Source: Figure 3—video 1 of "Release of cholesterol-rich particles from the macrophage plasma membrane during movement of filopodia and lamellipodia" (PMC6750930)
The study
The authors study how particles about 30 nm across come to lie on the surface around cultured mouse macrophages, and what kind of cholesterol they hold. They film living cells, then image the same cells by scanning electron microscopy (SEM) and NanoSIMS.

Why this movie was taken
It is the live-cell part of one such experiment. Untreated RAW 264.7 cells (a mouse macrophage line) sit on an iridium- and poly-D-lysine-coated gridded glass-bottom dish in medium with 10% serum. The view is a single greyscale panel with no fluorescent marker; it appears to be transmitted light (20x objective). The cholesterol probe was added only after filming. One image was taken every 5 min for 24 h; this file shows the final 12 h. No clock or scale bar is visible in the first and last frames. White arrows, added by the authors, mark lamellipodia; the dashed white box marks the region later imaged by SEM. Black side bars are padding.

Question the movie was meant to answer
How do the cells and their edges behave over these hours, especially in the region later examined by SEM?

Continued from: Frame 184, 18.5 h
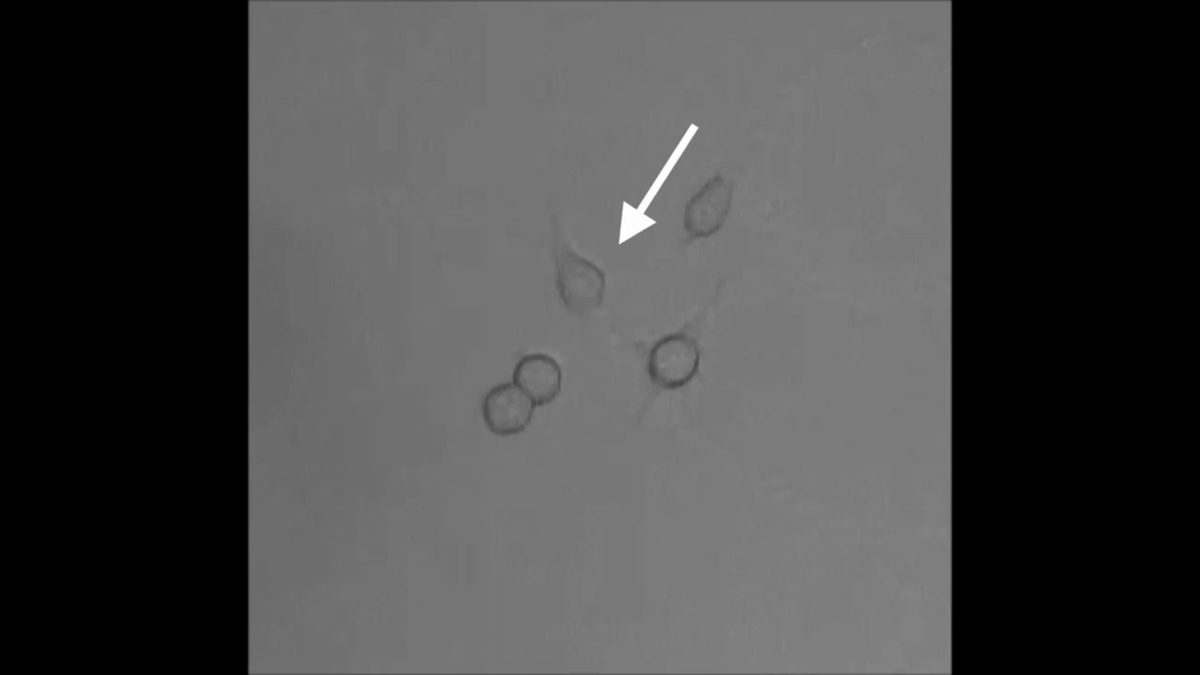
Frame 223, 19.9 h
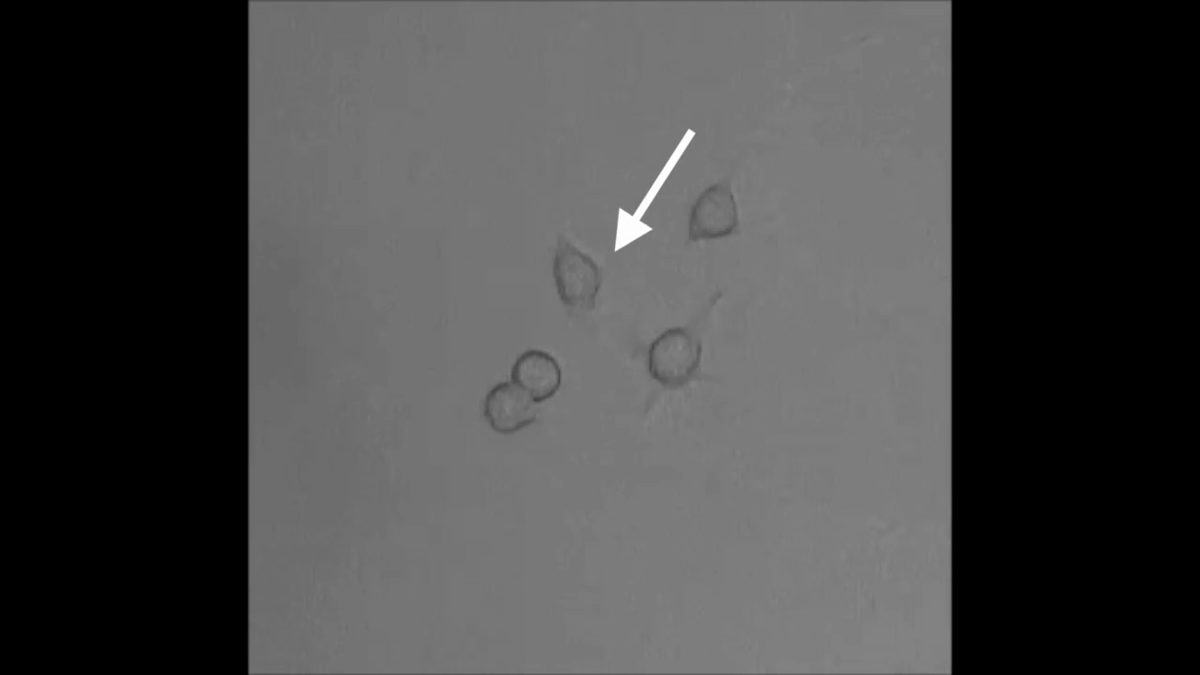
The macrophages now cycle their edges in place, with protrusion and contraction nearly cancelling. The lone cell shows this most clearly. It stays mostly round until 19.5 h, then by 19.7 h is drawn into a spindle with thick processes at opposite ends, and by 19.9 h is round again. Cytoplasm may spread along fibres that still anchor it, before myosin contraction pulls it back. The process away from the touching pair again ends in a knob at nearly the same spot, which supports lasting adhesion there.

The round partner has stalled: its leading end tapers and shortens, a forked process appears at its rear at 19.7 h, and it becomes triangular with almost no net advance. Its migration was a burst rather than sustained travel.

The oval macrophage flattens, lengthens by 19.5 h, then compacts. A faint fringe faces the arrow, perhaps a thin lamella, though an optical halo is possible. In the touching pair, one cell's rim opens into a small lip by 19.9 h, possibly the start of spreading.

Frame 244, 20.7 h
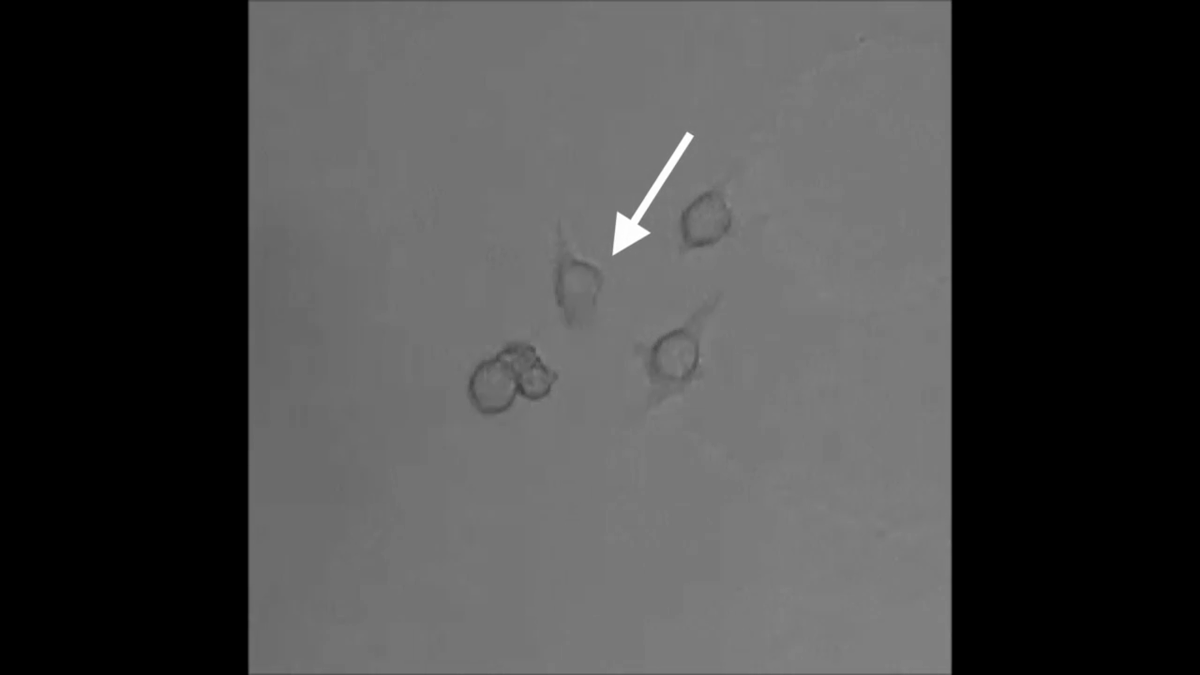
One macrophage of the touching pair, compact for hours, abruptly breaks up into a dark, crumpled mass with a smoother lobe beside it between 20.6 and 20.7 h, within one sampling step, while its neighbour stays single, smooth and round. Apoptotic blebbing is my leading reading: the outline is bumpy throughout and the parts differ in size and texture. In apoptotic cells generally, caspase-activated ROCK1 drives forceful actomyosin contraction and membrane blebbing (PMC8087448). Cytokinesis with blebbing poles is the main alternative, but when another RAW cell in this study divides it pinches into two smooth daughters of similar size. No chromosomes or death marker are visible, so whether the parts re-spread or fragment will decide. The neighbour's lip closed by 20.2 h, so it was not the start of lasting spreading.

The lone macrophage repeats its cycle: it goes from round at 20.1 h to webbed and angular, becomes a knobbed spindle by 20.6 h, then shortens again. The oval macrophage spreads a faint sheet, probably a lamellipodium, toward the pair by 20.7 h, with a thin, probably adherent, fibre stretched behind it.

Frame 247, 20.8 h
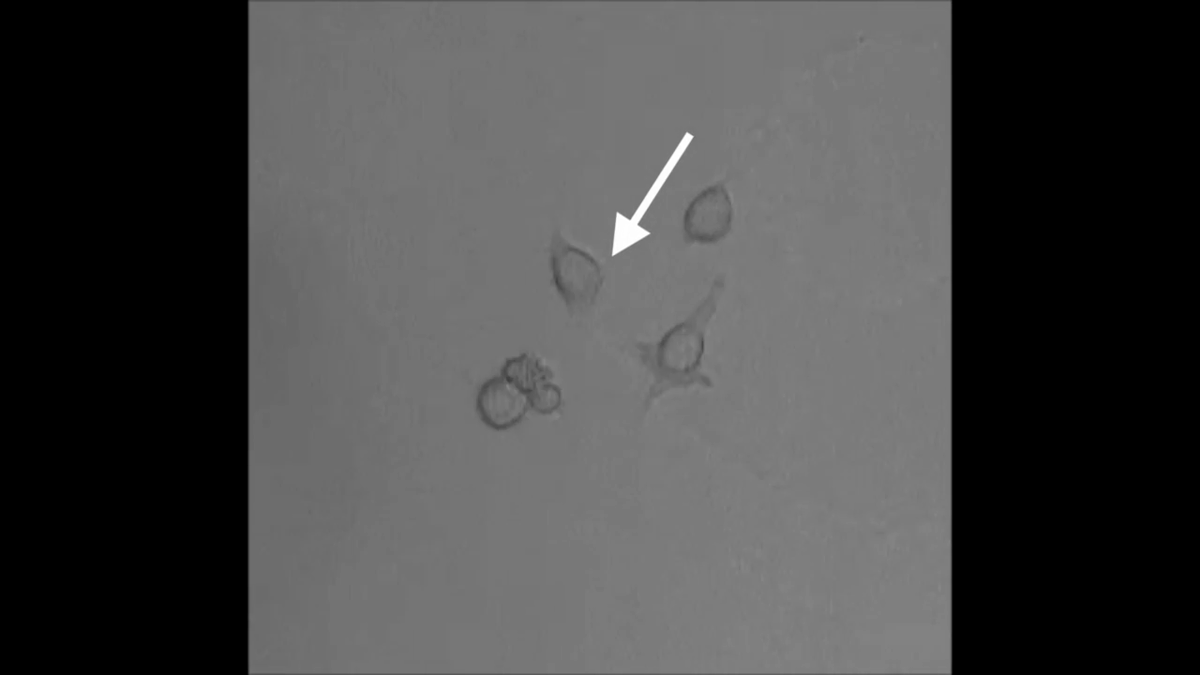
The blebbing macrophage looks still more like a dying cell. One part is crumpled into many small bumps, while the other is smooth, round and only about 0.6 of a normal cell's diameter. Blebs this uneven, where actomyosin pressure pushes weakly attached membrane outward, would fit apoptosis, although only fragmentation or re-spreading will settle it. Its neighbour remains smooth and single, and the whole cluster shifts by about a third of a cell diameter while other cells move differently, so its hold on the glass is probably weak.

The lone macrophage spreads again. Its knobbed process extends, and webbed arms flare on the opposite side around a smaller central body, as if cytoplasm were flowing out between several anchors.

The oval macrophage withdraws much of its sheet and shifts back toward its stretched fibre, which shortens into a broader point, consistent with contraction against a lasting adhesion.

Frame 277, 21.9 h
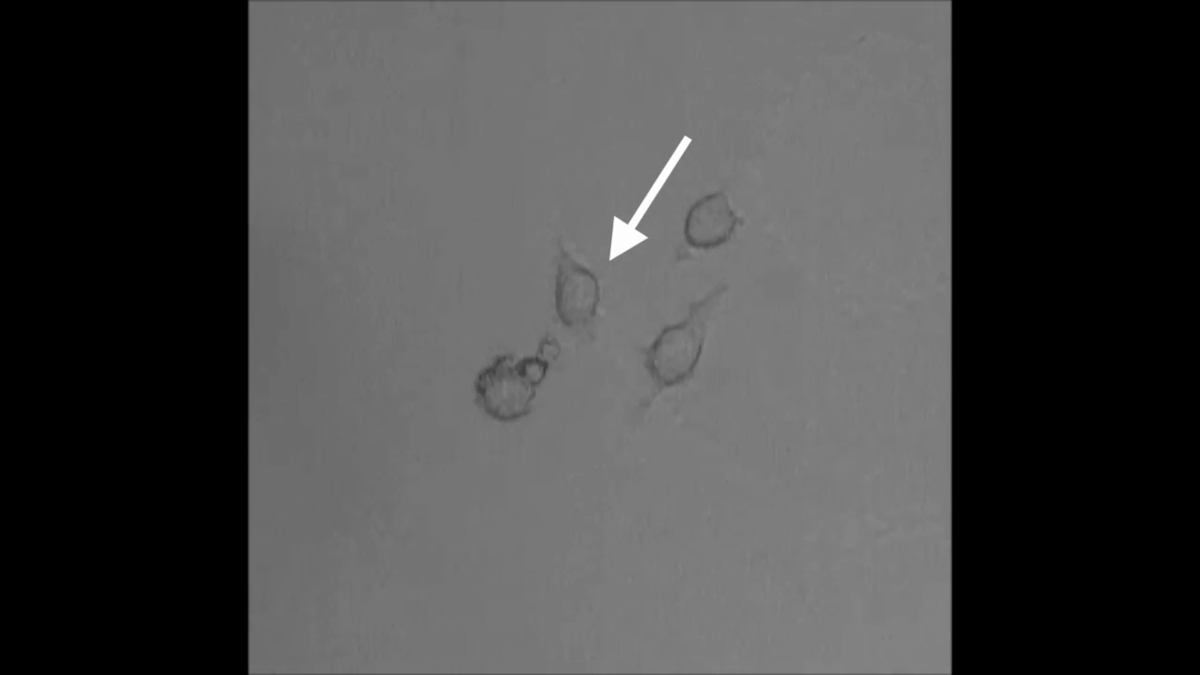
The blebbing macrophage fragments, which is what a dying cell does and dividing daughters do not. The crumpled part merges in outline with its neighbour, whose smooth rim turns bumpy between 21.1 and 21.5 h. The small smooth lobe, probably a large bleb, turns pale at 21.4 h and has lost its clear outline by 21.5-21.7 h, perhaps through membrane rupture, though a focus change could contribute. By 21.9 h one lumpy body remains, with small vesicle-like bodies strung toward the oval cell, the nearer one already free of the cluster. Late apoptosis with shedding of apoptotic bodies would fit; human monocytes disassemble in this way (PMC4490561). Whether the neighbour is dying too, carries fragments on its surface or is engulfing them cannot be told; uptake is not visible.

The lone macrophage trades its many arms for a two-ended spindle by 21.3 h, then partly compacts, probably pulling against opposite adhesions. The oval cell edges toward the dying cluster by 21.9 h, its rear fibre still stretched behind it; attraction to the debris is only a guess.

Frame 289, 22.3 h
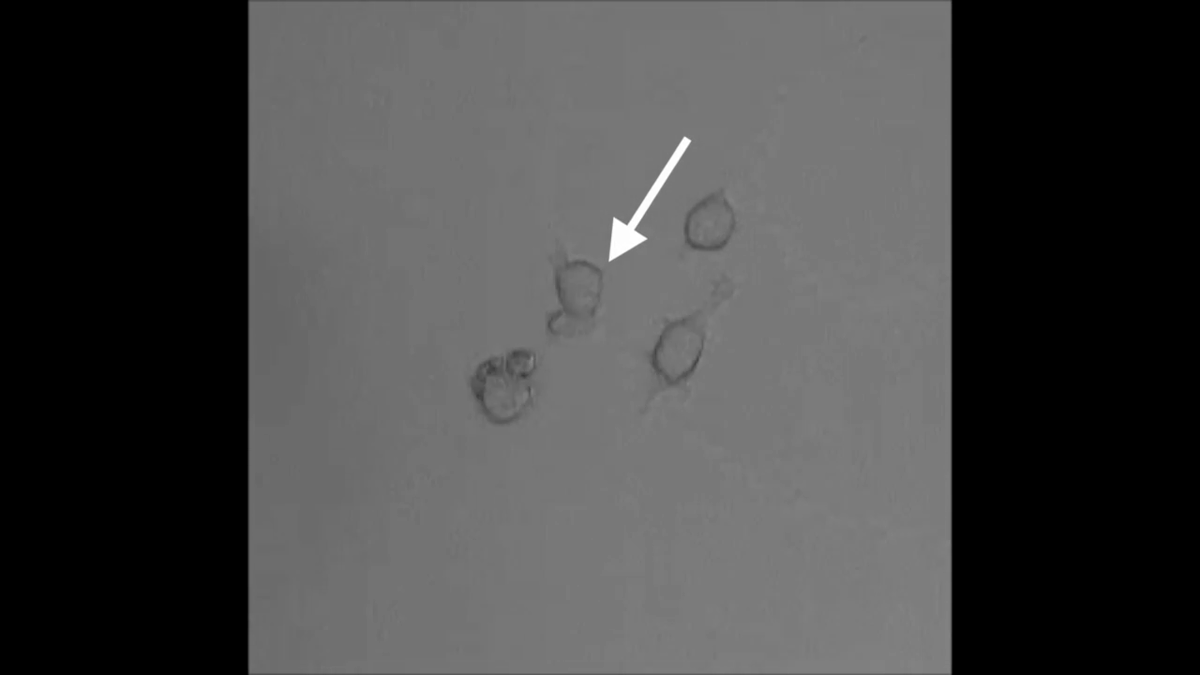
The oval macrophage may be capturing debris from the dying cluster. The small vesicle-like body lying between them at 21.9 h, about 0.4 of a cell diameter across, appears to have moved to the oval cell's margin by 22.0 h, and it touches that margin by 22.1 h. The cell then spreads a faint sheet around this site, and by 22.3 h a curved lobe projects beside it. Macrophages generally bind apoptotic debris through receptors that trigger actin-driven cup formation, which would fit. The lobe could instead be the cell's own ruffle or bleb, and internalisation is not visible. The oval cell's opposite fibre shortens but stays.

In the cluster, one rounded body keeps a fairly continuous outline, with fragments pressed against one side. The neighbour may therefore be intact and carrying or engulfing debris, rather than dying as well.

The lone macrophage extends a process with a splayed tip toward the cluster's side by 22.0–22.1 h, largely withdraws it by 22.2 h, then lengthens the opposite way, where a frilled tip reappears. Protrusion alternates between its two ends, and the body barely travels.

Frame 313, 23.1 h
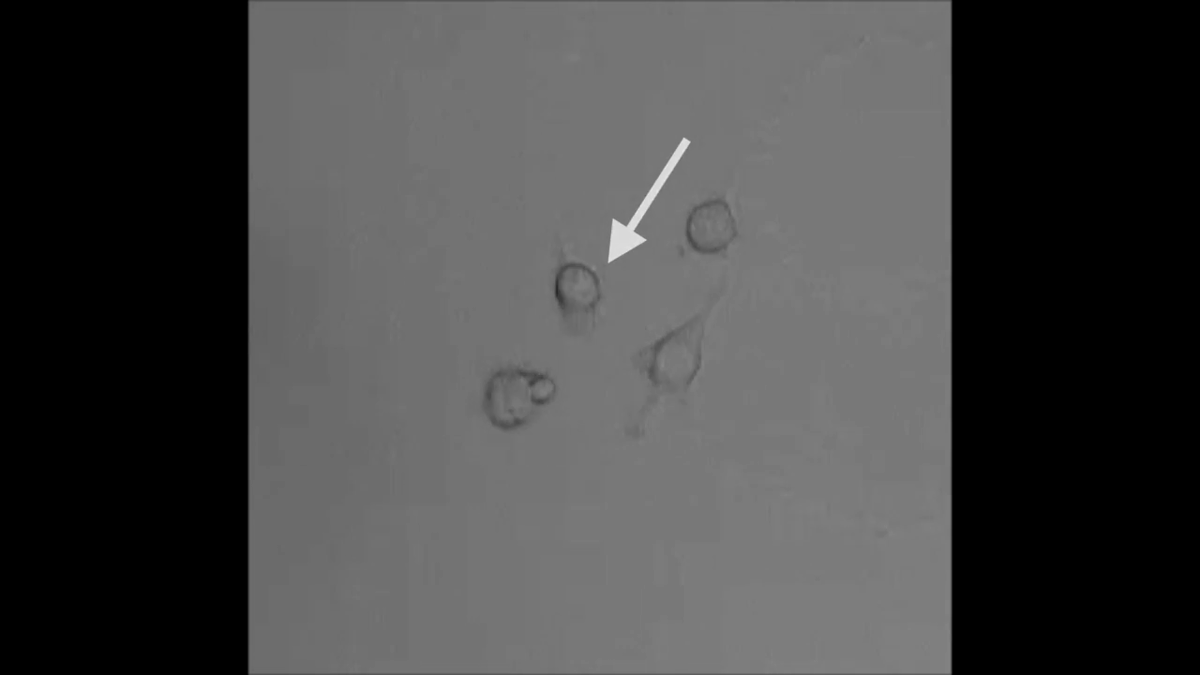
The oval macrophage probably engulfs the body it had been holding. Its curved lobe resolves by 22.4–22.5 h into a small, rounded body joined to the margin at a narrow contact, which looks more like captured debris than a ruffle. By 22.6 h, one sampling step later, nothing remains outside and a new, strongly refracting inclusion of similar size lies within the cell's outline at that end. The cell becomes angular, then rounds up around the inclusion by 22.9 h, and a bright patch is still inside it at 23.1 h. An actin-built cup closing around apoptotic debris, followed by contraction, would fit, although a body lying on top would look similar and rounding itself sharpens internal contrast. By 23.1 h the cell is compact, with a faint sheet still spread toward the cluster.

The cluster's main body keeps its outline and retains one fragment at its side. It looks less bumpy by 23.1 h, but its rim also blurs, probably from a focus change, so this says little about whether the neighbour survives.

The lone macrophage lengthens at both ends by 22.6 h, loses most of its process away from the partner, spreads several arms by 23.0 h, then regains a knobbed tip on that side: its edges keep exchanging while its body barely travels.

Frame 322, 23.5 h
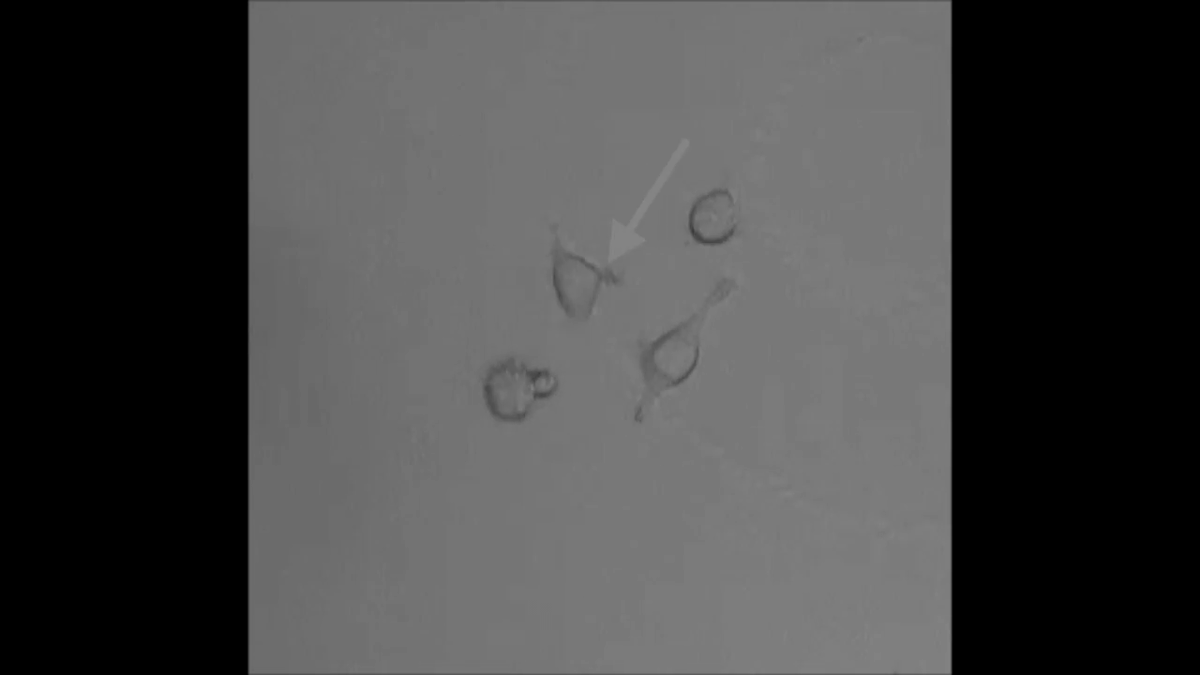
The oval macrophage re-spreads and switches its protrusive side. Still compact at 23.2 h, it loses its sharp rim by 23.3 h, and by 23.4 h it is flat and angular, with a short, ruffled process at the arrow, probably a lamellipodium driven by local actin growth. The process lengthens slightly by 23.5 h, while the older sheet toward the cluster is drawn in or absorbed and the opposite fibre broadens at its base. Tension between these two corners would explain the straight edge joining them. No distinct inclusion remains visible in the flattened cell, so the earlier engulfment stays unproven.

The lone macrophage withdraws its knobbed process away from the partner by 23.3 h, shows ragged webs there at 23.4 h, then a firmer process with a dark tip, while its opposite process thickens and gains a knob. It is a two-ended spindle again.

The cluster's main body is visibly bumpy along one side by 23.4 h; renewed blebbing or adherent fragments could explain it, so the fate of the neighbour remains open.

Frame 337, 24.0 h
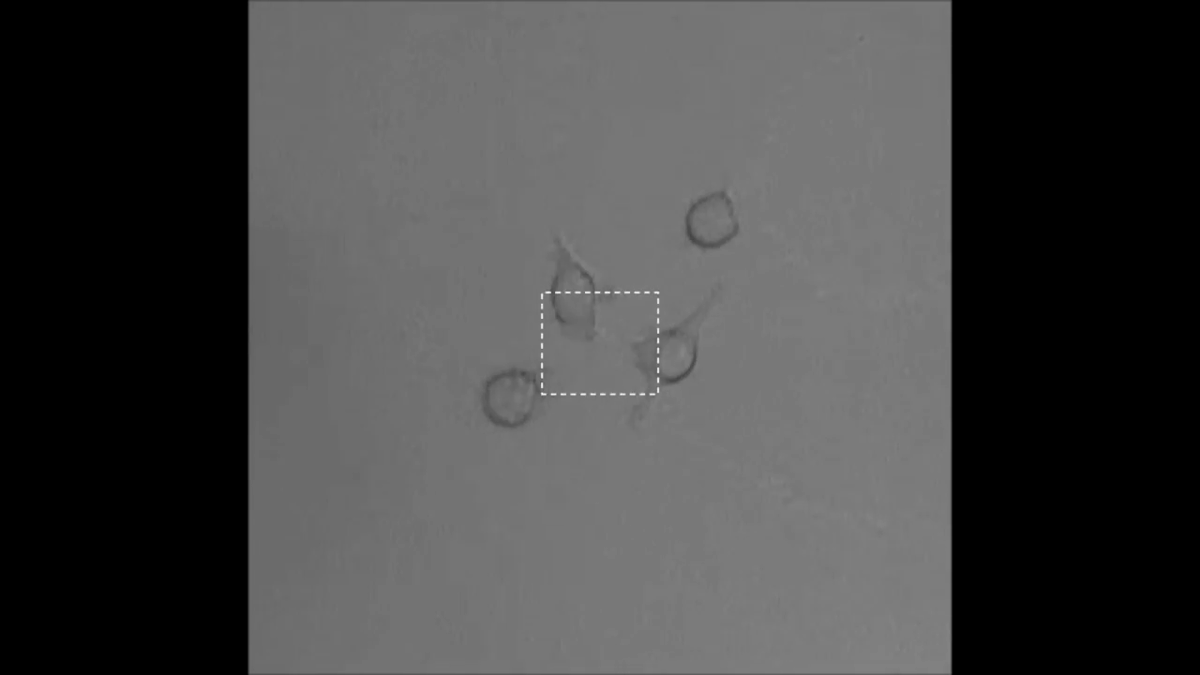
The oval and lone macrophages end the recording with thin edges spread into the region chosen for SEM. The oval cell's ruffled process shrinks to a faint trace by 24.0 h, while a low-contrast sheet, probably a lamellipodium, advances from its opposite side into the boxed ground and its older fibre stays stretched. The lone cell flares a ragged web into the box from the other side by 23.6 h. Its splayed process toward the round partner then thins as its body rounds, so contraction and spreading proceed at once in different parts of the cell.

In the cluster, the attached fragment overlaps a corner of the boxed region at 23.6 h, appears smaller afterwards and is gone by 24.0 h, leaving one round body with a mostly smooth rim. Engulfment by a surviving neighbour would fit, as would detachment or concealment underneath; detachment could leave debris on the ground to be imaged.

Repeated spreading and withdrawal makes membrane left by retracting edges a plausible source of the 30-nm particles, but this film shows only edge history; SEM and NanoSIMS must test that link.

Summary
RAW 264.7 macrophages hold the coated glass through adhesions while protrusion, probably branched-actin growth, competes with retraction, probably myosin contraction. In most cells this contest reshaped edges far more than it moved bodies. The lone macrophage's body stayed within about half a cell diameter of its start, repeatedly switching between a round form with fibres (14.9, 18.5 h), webbed sheets and a two-ended spindle (19.7, 21.3, 23.5 h). The oval macrophage extended a long process by 14.9 h, withdrew it, advanced by 16.8 h and slid almost all the way back by 17.7 h. Its round partner was the exception: it moved nearly two cell diameters away, mostly from about 16 to 18.5 h, then stalled. In the touching pair, one cell broke into blebs at 20.6–20.7 h and fragmented by 21.9 h, probably by apoptosis; the oval cell probably engulfed a shed body at 22.6 h. One round body remained at 24.0 h, its fate open. Times are approximate: the file holds 114 distinct images, where 12 h at 5-min sampling would give about 145.

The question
The movie answers it partly. Cell edges spread and withdraw within minutes to tens of minutes. In the boxed region, the lone cell pushes webs and short processes across one margin again and again from the start (for example 14.1, 15.4, 18.0, 20.2, 22.9, 23.6 and 24.0 h). The oval cell lay over another margin until about 14.3 h, was out of the box until about 17.8 h, then repeatedly spread sheets into it and pulled back (20.7, 22.3, 24.0 h). The box's margins were therefore covered and uncovered many times before SEM, whereas its centre stayed bare at this resolution. Under the arrow, the oval cell's ruffled end is visible at 12.2–12.6 h and a distinct process at 23.4–23.8 h, reduced to a faint trace by 24.0 h; other lamellae there are too thin to resolve. The film cannot show the 30-nm particles, their cholesterol, or whether retracting edges leave them behind.

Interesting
1. The lone macrophage's two main process tips return to within about a fifth of a cell diameter of the same spots from about 14 to 24 h. Long-lived adhesions or unseen tethers could guide re-spreading, as retraction fibres do for daughter cells after division (PMC7614879). I am confident of the recurrence, less of the cause. Interference reflection or TIRF imaging of a membrane label and paxillin would test it.

2. The oval macrophage probably engulfs debris from its dying neighbour: a body held at its margin until 22.5 h is gone at 22.6 h, when a refracting inclusion appears inside the outline and stays for over half an hour. Confidence is moderate, since a body lying on top could look alike; uptake by the cluster's remaining cell is much less certain. Annexin V and a pH-sensitive dye on the debris, with and without cytochalasin D, would show death and uptake.

3. Debris from the dying cell entered the SEM box itself: a shed body crossed it at 21.9–22.1 h and was probably taken up there, and another fragment overlapped its corner at 23.6–23.9 h. Some small particles there could thus come from death rather than edge withdrawal. The fragments are seen; a contribution to the 30-nm particles is speculative. Comparing SEM of ground near and far from dying cells, with or without a caspase inhibitor, would test it.

